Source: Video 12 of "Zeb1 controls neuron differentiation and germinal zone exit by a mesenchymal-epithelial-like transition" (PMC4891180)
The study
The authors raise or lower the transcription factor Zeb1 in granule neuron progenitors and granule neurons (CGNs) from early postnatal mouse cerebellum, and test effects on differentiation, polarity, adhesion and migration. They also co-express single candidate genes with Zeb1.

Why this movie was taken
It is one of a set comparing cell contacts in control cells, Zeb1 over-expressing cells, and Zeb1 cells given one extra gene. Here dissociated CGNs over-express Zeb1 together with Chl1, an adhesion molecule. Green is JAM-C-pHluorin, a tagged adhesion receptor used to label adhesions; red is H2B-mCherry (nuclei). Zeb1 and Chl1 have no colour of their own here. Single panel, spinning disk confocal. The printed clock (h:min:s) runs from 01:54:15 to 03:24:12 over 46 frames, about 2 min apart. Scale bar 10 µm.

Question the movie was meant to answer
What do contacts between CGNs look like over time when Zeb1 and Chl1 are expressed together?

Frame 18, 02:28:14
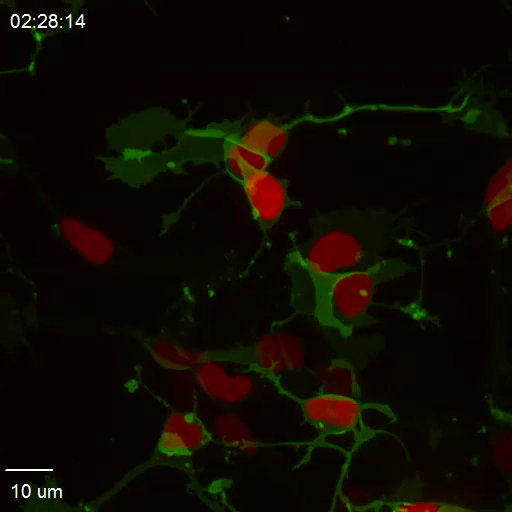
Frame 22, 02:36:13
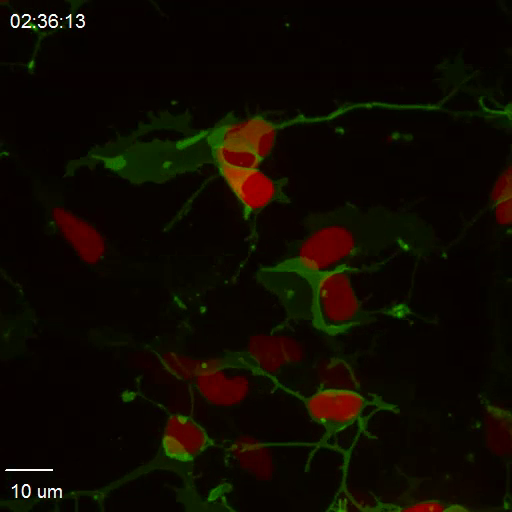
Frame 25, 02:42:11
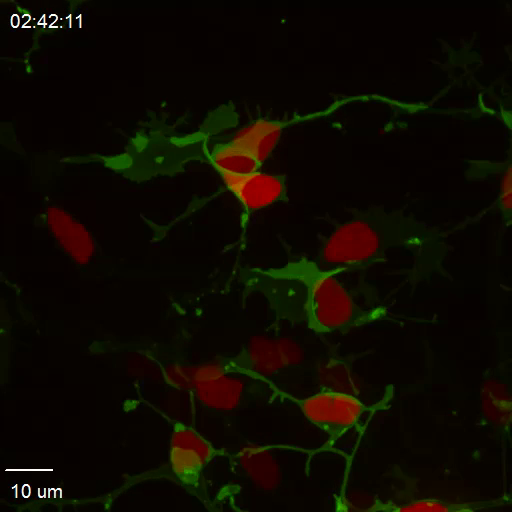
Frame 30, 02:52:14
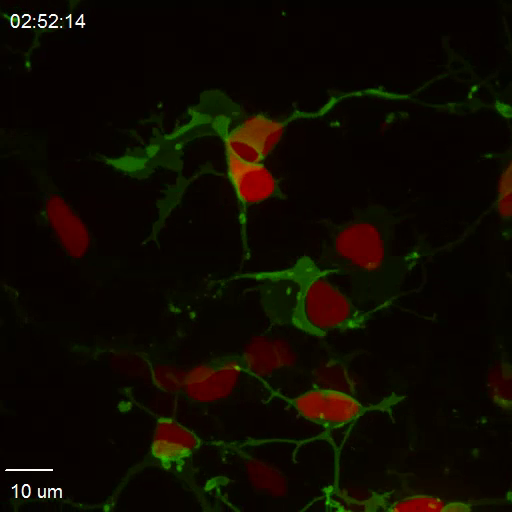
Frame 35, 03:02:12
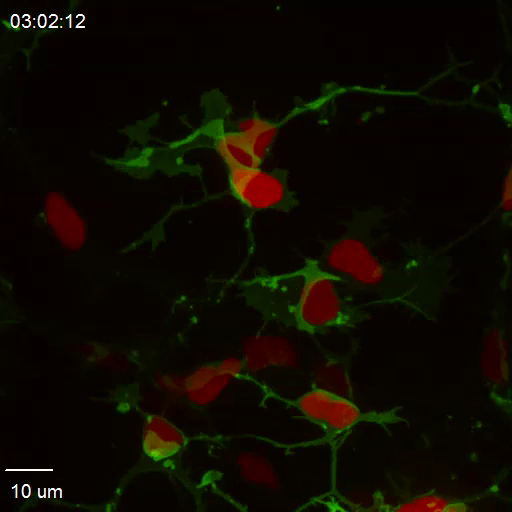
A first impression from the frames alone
JAM-C membrane closes over a soma within about 2-4 min and leaves a bare lens that lasts about an hour. Seen: the middle nucleus is essentially uncovered at 02:24, partly covered at 02:26, and covered from both sides by 02:28. A sharp-edged bare lens or spindle then persists, tilting and changing width, to 03:24. Inference: fast closure followed by long maintenance suggests two neighbours wrapping a soma up to a stable limit, or a self-organised receptor-free domain on the cell's own surface. A mere projected overlap would be expected to drift more freely. The notes describe the pattern but not this contrast in kinetics.

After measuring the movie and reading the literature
Neighbouring nerve cells slide over one cell body
In one cluster, a dark oval on a nerve cell body is most likely the part not overlapped by its labelled neighbours; it shrinks and reopens as they move, and similar overlap is seen in an untreated control culture.

Two things first. Whether the green sheets lie above or below the middle cell, and who owns them, cannot be tested: all cells share one green label and there is no z-stack. And the case is one soma and one event.

Seen: in a cluster of three granule neurons the middle cell body starts almost free of green. Its uncovered area averages 618 px in frames 1-16, then falls from 583 to 276 px over frames 16-18, 4 minutes, and a sharp-edged dark oval stays to the end.

The claimed contrast, fast closure and then a stable limit, is not there. The oval shrinks to 230 px, reopens to 517 px by frame 23, 84% of its starting mean, shrinks to 164 px, and ends at 455 px. Part of the early loss is a strap dividing the uncovered zone, with 93 and 79 px on its far side in frames 18-19.

That strap points to the cause. The bottom cell's arm first lies beside the middle cell, forks in frame 17, and runs across the middle nucleus in frames 18-19 with bare nucleus on both sides. Green from the top cell's side then re-draws the upper edge. Bare area rises and falls with the room between the two neighbours (rank correlation 0.63; 0.56 for frame-to-frame changes), but squeezing of the middle cell would give that too, and its distance to the bottom nucleus predicts nothing after frame 18 (0.09). Overlap by moving neighbours, about 80%, is therefore an inference.

The darkness is not proof of missing receptor. Green in the oval is below background and falls to zero on red nuclei in both movies tested, and the cell has a weak green rim of its own.

Elsewhere, sustained partial cover was found in 2 of 4 sister movies: 3 of 9 patches in control and 1 of 8 in Zeb1 plus Pard3a, but 0 of 7 in Zeb1 and 0 of 8 in Zeb1 plus Pard6a, against 5 of 9 here. So it is not unique to Zeb1 plus Chl1. A condition effect is not excluded, but with one movie each and different brightness and crowding it is untested.

The passages read and Figures 5, 6, 7 and 7 supplement 1 do not report it. The nearest work, PMC4289176, shows JAM-C in somas and leading processes with somas sliding past adhesions. What is left is one example of an arm crossing a neighbour: low interest.

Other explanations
1. Active wrapping of the soma by two neighbours up to a stable limit (about 8%). For: strap and sheet cross the nucleus; sustained cover is commonest in this movie (5 of 9 patches) and absent in Zeb1 alone (0 of 7), the direction expected if adhesion mattered, though brightness and crowding also differ and there is one movie per condition. Against: no plateau, reopening to 84% of the starting mean, and cover also in control.

2. Receptor-free domain on the cell's own surface (about 5%). For: sharp edges; the middle cell has its own weak rim; many nuclei have uncovered parts. Against: strap with bare nucleus on both sides; 'bare' is only below a clipped floor.

3. Shape change of the middle cell, optical section or colour clipping as the main cause (about 7%). For: bare area follows room between neighbours, as squeezing would also give; green is clipped on red nuclei; 53-86% of nuclear pixels in every movie have green below 1. Against: the moving strap, and green of about 72 in covered areas.

The first reader's argument that mere overlap would drift more freely fails: the patch does turn and resize about three-fold.

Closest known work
Nearest: PMC4289176 (opened passages), same lab and probe: JAM-C-pHluorin at leading-process junctions and in larger soma plaques, with the soma sliding past adhesions. Same: moving somas and JAM-C contacts in granule neurons. Left as new: only this one example of a green arm crossing a neighbouring soma and the bare patch it leaves.
PMC5331215 (opened passages): JAM-C puncta in leading process and soma by lattice light sheet; XZ views resolve a neuron-glia membrane interface, the view needed here; no soma coverage in the passages read.
PMC11469462 (opened passages): JamC at contacts between granule neurons; no soma wrapping in the passages read.
PMC6098834 (opened passages): supporting cells ensheath and partly unensheath neuron somas in zebrafish ganglia; similar geometry, different cell type.
PMC2766073 (abstract only): granule cells migrate in homotypic chains using Cadherin-2.
Searches: checks.

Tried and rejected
Stable limit: bare area per frame, rejected. Own-surface receptor-free domain: bare nucleus on both sides of the band at frames 18-19 counts against it. My own claim of 4 of 4 sister movies: reduced to 2 of 4 by a direct count. Specific to Zeb1+Chl1: not supported, since control has 3 of 9 and Zeb1+Pard3a 1 of 8, but 0 of 7 in Zeb1 and 0 of 8 in Zeb1+Pard6a mean a condition effect is not excluded.
Measurements against overlap: lens-to-bottom-nucleus distance does not predict area after frame 18 (0.09, p=0.63); the top+middle red footprint (1948-2512 px) has no step at frames 16-18, so no sudden stacking of nuclei is shown; the middle cell has a weak rim of its own.
Repeated frames: none in the printed part of the list. Tracker drop ratios mix coverage change with merging of touching nuclei and were not used as event counts; the same merging may affect the counts in a check.

